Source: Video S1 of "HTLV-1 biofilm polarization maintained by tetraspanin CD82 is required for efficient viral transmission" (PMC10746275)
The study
HTLV-1 is a retrovirus that spreads mainly by contact between cells. Infected T cells can carry virus particles outside the cell in aggregates called viral biofilms, held with extracellular matrix and adhesion molecules. The authors study what these are made of and whether the membrane proteins CD9, CD81 and CD82 affect their organisation and virus transmission.

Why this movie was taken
It is part of the basic description of the fluorescent virus marker, before any tetraspanin is silenced. Living C91-PL cells (a chronically HTLV-1-infected human T-cell line) were electroporated with a plasmid for Gag-YFP, the main viral structural protein fused to YFP. Imaging began about 20 h later, every 15 min for 5 h (epifluorescence, on an automated Zeiss Cell Discoverer 7). Single panel: cells in grey (apparently transmitted light), Gag-YFP in a colour scale that appears to run from blue (weak) through green to yellow-white (strong). White arrows were added by the authors; their meaning is not given in the text available. No clock is printed. Scale bar 10 µm.

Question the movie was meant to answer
How do the amount, shape and position of the Gag-YFP signal change over hours in living infected cells, and where is it relative to neighbouring cells?

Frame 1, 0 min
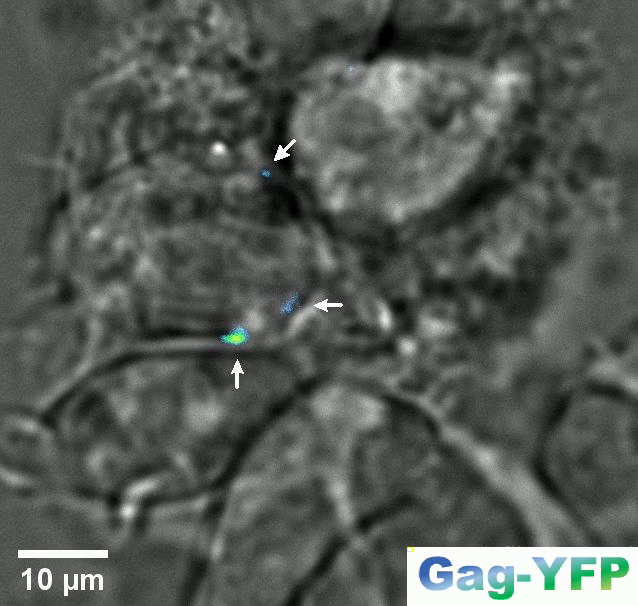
These C91-PL T cells carry HTLV-1 permanently and make its proteins all the time, and some now also make Gag-YFP from the introduced plasmid. Gag is the structural polyprotein: in other work, its myristoylated matrix domain binds the inner leaflet of the plasma membrane, where Gag molecules multimerise and bud as particles roughly 100 nm across. HTLV-1 particles often stay on the producer cell in matrix- and glycan-rich clusters, and pass to other cells where the two touch. The movie asks whether Gag gathers, moves or disperses over hours, and whether it lies where cells meet.

At the start, about 20 h after electroporation, the cells are tightly packed and Gag-YFP is already concentrated in a few places. The strongest accumulation, about 3 µm long, lies along the border between a large cell and the flattened neighbour below it. A weaker patch sits a few micrometres away near the same cell's edge, and a small spot lies near the border with the bright rounded cell. The largest is far bigger than one virion, so it probably holds many Gag assemblies, although blur enlarges it. The rest of the cytoplasm shows no signal at this display setting, so diffuse Gag may be present but hidden. Epifluorescence cannot tell budded virus from Gag under the membrane or in vesicles, and the cells' own Gag is unlabelled.

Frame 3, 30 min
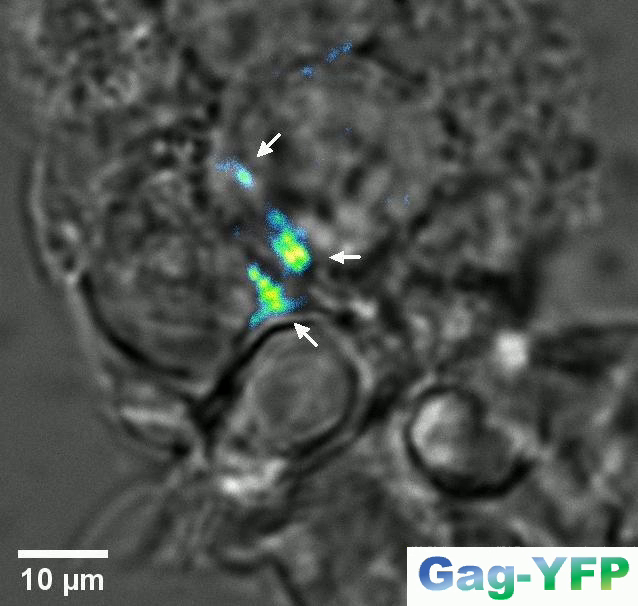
Gag-YFP now fills much larger accumulations where the large cell, the rounded cell and the lower neighbour meet. The middle patch, barely detectable before, gains most of its brightness in the first 15 min and is now about 8 µm long. The lower one first spreads along the border with the lower neighbour, then extends away from it to a similar length. The upper spot brightens, then partly fades, and small new spots line the rounded cell's far edge.

Lateral gathering of Gag assemblies, or of virus already held on the surface, could build such patches, with new synthesis adding to them. But the cells shift and change outline meanwhile, so patches may also have turned or moved into focus; the upper spot's rise and fall fits that. The patches stay compact and near the contacts as the cells move, so they are probably attached to a cell surface. Which cell carries them, and whether any Gag has transferred, remains unresolved.

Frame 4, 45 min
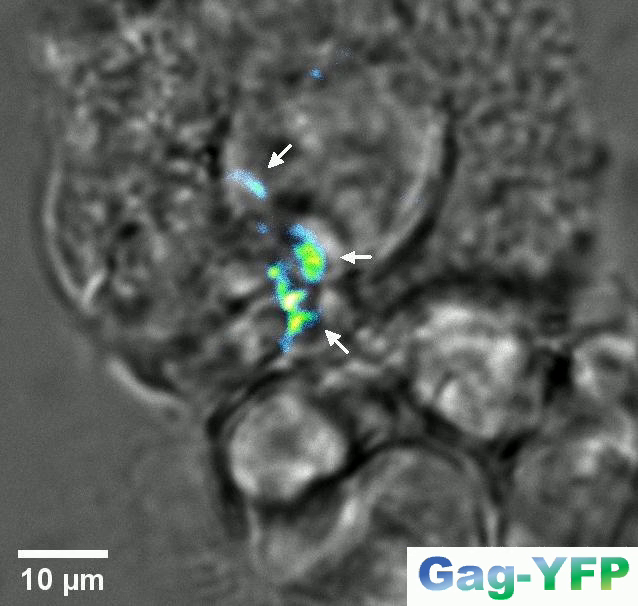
The Gag-YFP accumulations stay with the upper pair of cells while the lower neighbour seems to pull away. All three patches shift together by about 2 µm and nearly keep their spacing, whereas the lower neighbour's bright body now lies several micrometres farther off. The lower patch is therefore probably not carried by that neighbour, but by the large cell, the rounded cell or material held between them. A change of focus, or another cell moving in, could exaggerate the separation.

The lower patch also changes shape, lengthening from about 7 to 9 µm and resolving into a chain of linked lobes with a brighter centre and a weak tail toward the departing neighbour. Surface-held clusters could be stretched or rearranged as the contact remodels, perhaps with assemblies tethered together by matrix; tilting of the patch could look similar. The middle patch stays compact, and the faint spots on the rounded cell's far edge mostly vanish. No Gag visibly leaves with the neighbour.

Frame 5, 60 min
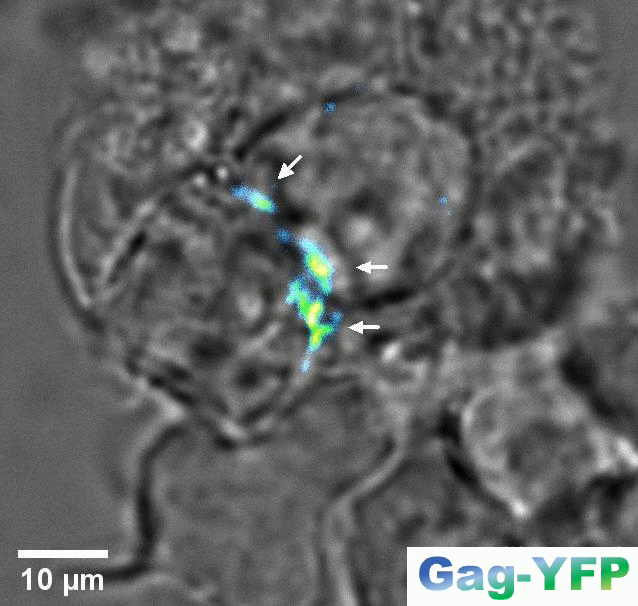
The Gag-YFP accumulations keep their form while the cells around them rearrange, and they now line up along the border between the large cell and the rounded cell. The upper patch, a small spot, the middle patch and the lobed patch form a broken line about 20 µm long there. They move about 2 µm, and the lower chain keeps its lobes and tail, so its parts are probably held together, by matrix or by a shared membrane.

The paired faint spots on the rounded cell's far edge shift about 4 µm but keep their spacing and stay near that edge, as surface-attached Gag would. The main patches could be on either cell or between them. The upper patch brightens slightly, perhaps from focus.

A broad, flat cell now abuts the large cell from below, so the neighbour's apparent withdrawal may have been spreading or replacement by another cell. No Gag-YFP is visible inside it, so transfer is not shown.

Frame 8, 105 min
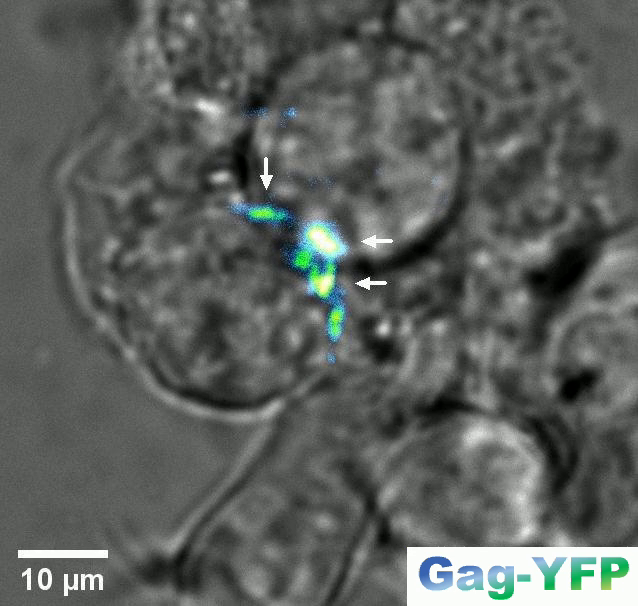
The Gag-YFP accumulations on the large cell's border draw together and become more concentrated, mainly between 75 and 90 min. The middle patch shortens from about 6 to 5 µm while its core brightens to the top of the display scale and stays there at 105 min. Its gap to the upper patch narrows from about 10 to 7 µm, and the lower chain folds into a cluster of lobes around a darker centre, trailing a beaded tail. Existing assemblies being gathered on the membrane could explain this, with new Gag adding to them, but tilting or refocusing could also shorten and brighten a patch.

The lower chain and tail move about 3 µm with the large cell as it rounds up, and the tail follows that cell's margin beyond the rounded cell, which shifts farther. This favours attachment to the large cell, without excluding shared material. The cells below keep changing shape or being replaced, yet none visibly acquires Gag-YFP.

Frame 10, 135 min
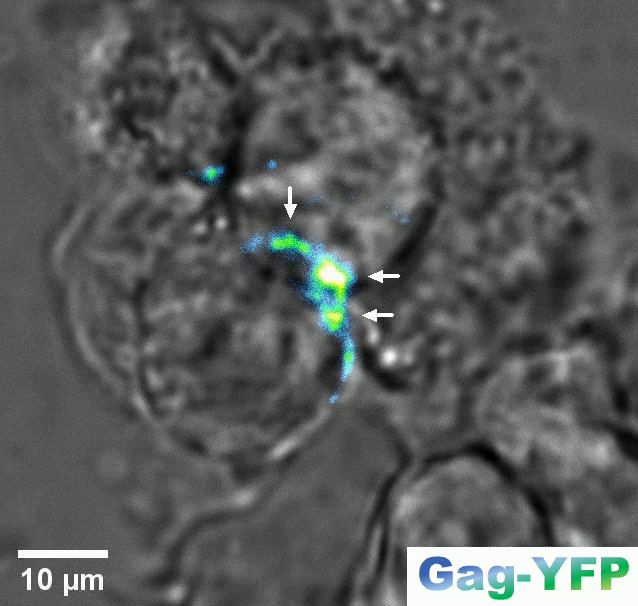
The Gag-YFP accumulations along the large cell's border join into one nearly continuous arc. The upper patch closes on the middle one from about 7 to 6 µm by 120 min, when a weak strand of signal already bridges the gap; the bridge strengthens by 135 min. The middle and lower cores keep their spacing of just under 5 µm, while the cluster's side lobe weakens. Linked assemblies may be drawn together as the contact remodels, or weak Gag between them may have strengthened or come into focus.

The whole array moves about 4 µm with the border, but most of the cell group moves about 3 µm the same way, so this movement alone does not show which cell carries it. The thinning tail still curves along the large cell's margin, which favours attachment there.

A separate spot, faint at 120 min, brightens by 135 min where the granular cell meets the large and rounded cells. It could be new gathering, Gag shifted from the rounded cell's edge, or a focus change, so transfer is not shown. The cells below still show no Gag-YFP.

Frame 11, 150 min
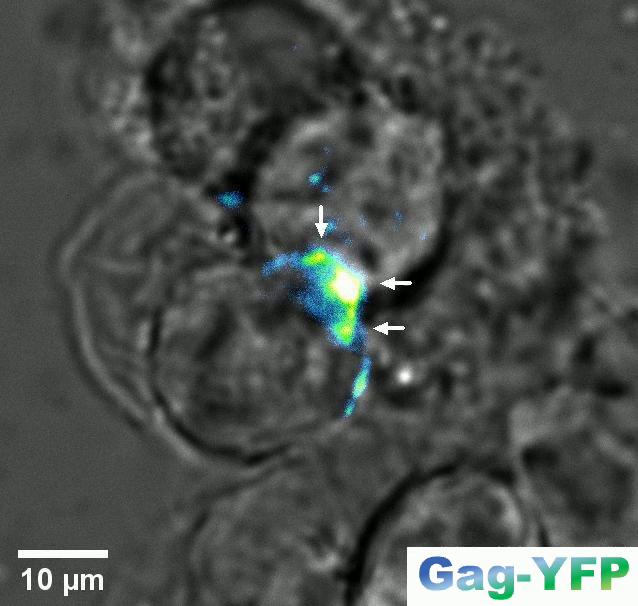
The Gag-YFP array becomes more compact as the rounded cell shifts toward the large cell. The upper patch moves about 4 µm, whereas the middle and lower cores move about 2 µm, so its gap to the middle core narrows from 6 to about 4.5 µm. The middle and lower cores stay about 5 µm apart, suggesting a firmer link between them. The middle core enlarges, and weak signal spreads over the large cell's side of the contact. Movement of the contact probably draws surface-held assemblies together, with newly made Gag possibly adding to them, but a tilted membrane or changed focus could also produce this broad, weak signal.

The tail still follows the large cell's margin. It moves only slightly more than the surrounding cells, which shift by about 1.5 to 2 µm in the same direction, so its movement does not tell us what it is attached to. The spot beside the granular cell dims as the junction shifts but stays in place there, so only its brightening was brief. Small spots become clearer over the rounded cell; surface Gag coming into focus is as plausible as transfer.

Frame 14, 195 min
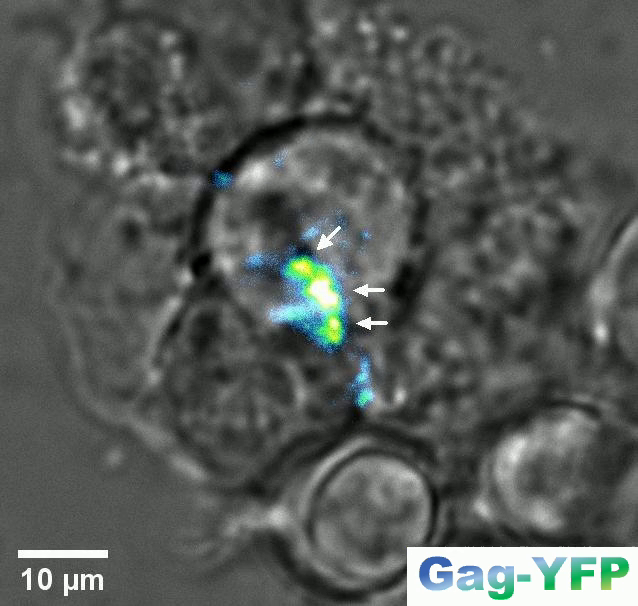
The Gag-YFP array keeps compacting while the contact beneath it is reshaped. At 165 min the middle core stretches into a band that runs into both the upper and lower cores; by 180 min three cores can be told apart again. The middle and lower cores, about 5 µm apart at 150 min, close to about 4 µm by 180 min; this weakens my earlier idea of a firm link there. The upper gap narrows to just under 4 µm by 195 min. Sliding membranes probably gather surface-held assemblies, though tilt could also shorten these gaps.

Between 165 and 180 min the main cores shift by about 2 to 4 µm while the tail barely moves and a gap opens between them, so part of the chain may be anchored separately. Then, by 195 min, the rounded cell slides about 4 µm toward the large cell, yet the array moves less than 1 µm. Most of the array now lies within the rounded cell's outline and only the lower part remains at the border. The two cells probably overlap in depth. Because the array did not follow the sliding cell, firm attachment to that cell's main body is unlikely; the large cell, matrix in the contact or a slower part of the rounded cell could hold it.

A weak side arm sharpens by 195 min. A round cell arrives close to the tail's end, but shows no Gag-YFP.

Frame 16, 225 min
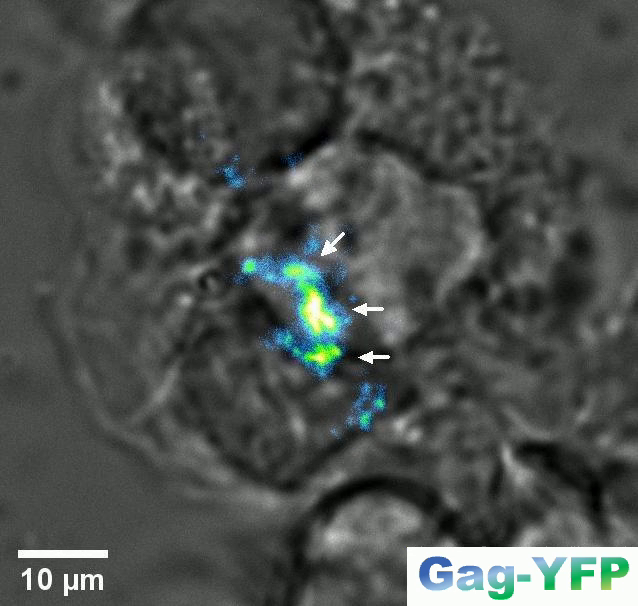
The Gag-YFP array stretches again as the rounded cell flattens and shifts its bright body away from the large cell, mostly before 210 min. The middle-to-lower gap opens first, from about 4 to 5 µm. The upper-to-middle gap follows after 210 min, from under 4 to about 5 µm. Compaction was therefore reversible: loosely linked assemblies are probably pulled together and apart as the contact remodels, although tilt could contribute.

The main array does not follow the rounded cell's body but returns to the border beside the large cell, weakening the case for firm attachment to the rounded cell. A retained thin rear of that cell remains possible. A formerly weak spot brightens at 225 min, joined to the upper patch by a faint bridge; Gag gathering or refocusing could explain it.

The tail separates into several spots along the large cell's margin, as tethered clusters might. The round cell near it moves off without visible Gag-YFP.

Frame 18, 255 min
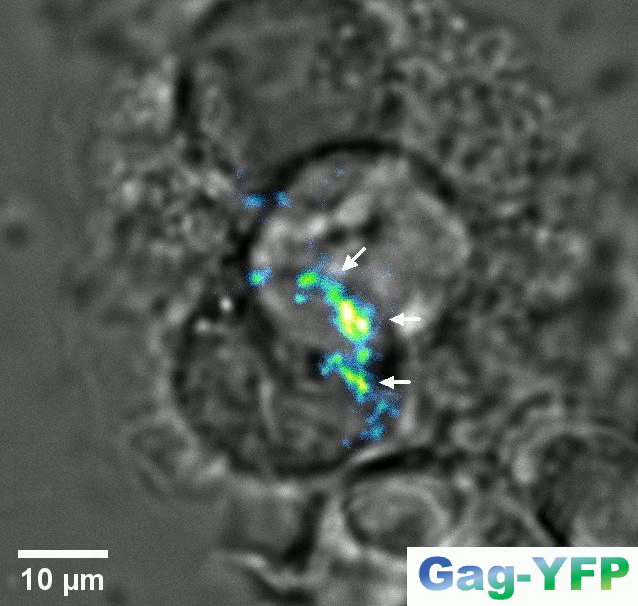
The contact is pulling the Gag-YFP array lengthwise, mainly between 240 and 255 min, as the rounded cell regains a round outline and the large cell draws in its thin margin. The upper-to-middle and middle-to-lower gaps both widen from about 5 to 7 µm. The lower patch instead moves toward the tail, narrowing that gap from about 7.5 to 4.5 µm, and a small lobe still links it to the middle patch. Loosely tethered assemblies are probably being drawn apart by membranes moving differently.

The middle core brightens at 240 min and then loses most of its top-of-scale area by 255 min, when the visible array also covers less area. Thinning of a stretched patch could dim it, but Gag is unlikely to be lost and regained this fast, so tilt or a change of focus probably contributes to the apparent stretch too.

The upper and middle patches now lie within the rounded cell's outline, while the lower patch and tail stay over the large cell's side. This supports a retained rear of the rounded cell and softens my last argument against attachment there. The array may bridge both surfaces, but overlap in depth could look the same, so transfer is not shown.

The faint bridge to the side spot disappears, leaving that spot at the rounded cell's edge.

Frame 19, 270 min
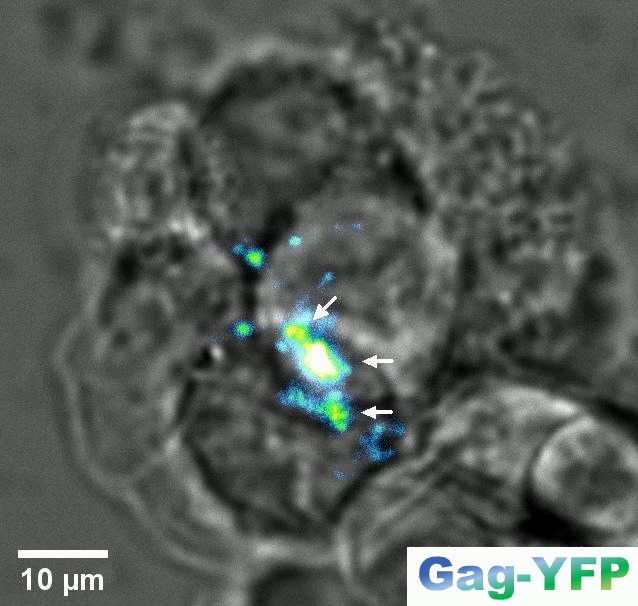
The rounded and large cells shift together by roughly 4 to 6 µm and carry the main Gag-YFP patches with them, while the contact shortens again. The upper and middle patches move nearly 6 µm, the lower about 4 µm and the tail only 2 to 3 µm. The upper-to-middle gap therefore closes from about 7 to 4 µm and the middle-to-lower gap from about 7 to 6 µm, while the lower patch moves away from the tail again. This second compaction supports loosely linked assemblies on membranes that move differently, with the tail probably anchored separately.

The middle patch becomes a broader core at the top of the display scale, and weak signal surrounds the upper patch. Gag probably gathers there as patches converge. However, the spot that has sat at the junction with the granular cell since about 120 min also brightens sharply, far from the array, so refocusing may contribute.

The side spot keeps its spacing from the upper patch but now lies just outside the rounded cell's apparent edge, near the neighbouring cell on that side. It may be held in the junction; transfer is not shown.

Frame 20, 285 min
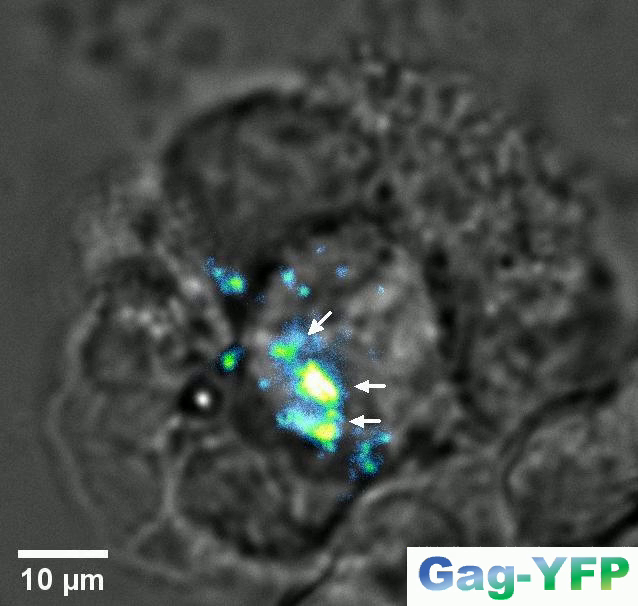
The Gag-YFP array shifts by about 2.5 to 3 µm, but so does the whole cell group: the rounded cell, the large cell's margin and the upper neighbour all move about 3 µm in nearly the same direction. This shared movement therefore cannot tell us which cell carries the array, or whether the tail is anchored separately. The rounded cell's outline now appears to reach farther over the contact, so the upper, middle and lower patches all lie within it. Overlap in depth remains a possible reason.

The links within the array still give. The middle-to-lower gap closes from about 6 to 5 µm, while the upper-to-middle gap opens from about 4 to 5 µm. The lower patch and its side arm brighten and join the middle core, as converging Gag assemblies might. Visible Gag-YFP now covers its largest area so far. However, the tail and small spots over the rounded cell brighten too, so refocusing probably contributes.

The side spot and the older spot at the junction with the granular cell move about 4 µm but stay outside the rounded cell, probably held between cells. Transfer is still not shown.

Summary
Chronically infected T cells build Gag into particles at the plasma membrane, and in other work HTLV-1 particles remain on the producer cell in matrix-held clusters (PMC3185612). Here Gag-YFP begins as a few small patches near cell borders (0 min). It fills larger accumulations within 30 min, the middle patch mostly in the first 15, and forms a broken line about 20 µm long between the large and rounded cells by 60 min. The array then compacts and its middle core brightens (75–105 min), weak signal bridges the patches (from 120 min), and the cores briefly run together as a band (165 min). Between 180 and 195 min the rounded cell slides about 4 µm over the contact while the array moves less than 1 µm. The array stretches at 225–255 min, when gaps reach about 7 µm, and shortens again by 270 min. Meanwhile the cells reshape and neighbours come and go. The patches keep their order and stay together, so they are probably loosely linked assemblies held on moving membranes, with new Gag possibly added. By 285 min the three main patches lie within the rounded cell's apparent outline.

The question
The movie answers this partly. The area of visible Gag-YFP rises from about 8 to 60 µm² in 30 min, stays level to 75 min, then climbs unevenly to about 130 µm² by 285 min, much of the later gain being weak signal. The middle core reaches the top of the display scale at 90 min and stays there, shrinking at 225 and 255 min. Synthesis, gathering and refocusing cannot be separated, and saturation hides later gains. Shape changes clearly, from small patches to a linked chain (60 min), a compact array (150–195 min) and lobed patches with a fragmented tail (225 and 285 min). The array stays at or near the contact between the large and rounded cells. Its failure to follow the sliding rounded cell argues against firm attachment to that cell's main body, but the carrier is unresolved because the cells probably overlap in depth. Gag inside a cell is also possible, since other HTLV-1-infected T cells gather Gag into large intracellular puncta (PMC11801699). Transfer to a neighbour is not shown.

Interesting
1. The array compacts, stretches and compacts again (195, 255, 270 min) without losing its order. Its links may be elastic or slippery, such as matrix, adhesion molecules or shared membrane. Confidence is low to moderate, because the most stretched array (255 min) is also much dimmer than at 240 and 270 min, as tilt or defocus would make it. Fast 3D imaging with a membrane marker, before and after enzymatic matrix removal, would test this.

2. Several neighbours touch or approach the array, yet none visibly acquires Gag-YFP. These neighbours belong to the same infected line, so they are not typical targets, and contact between them says little about infection. Small transfers and unlabelled virus would also be missed. Differently labelled uninfected target cells, imaged in 3D with an entry assay, would test whether contact alone suffices.

3. Two spots lie outside the rounded cell at the end. One has sat at the junction with the granular cell since about 120 min, mostly weak and bright only at 135 and 270–285 min; the other remained after its bridge to the upper patch disappeared (255 min). Pieces of the array may lodge in junctions and persist there for hours, a possible step in spread. This is a guess, since refocusing changes their brightness and the first spot was never seen to detach. Photoconvertible Gag with surface Env staining, followed by correlative electron microscopy, could trace their origin and location.

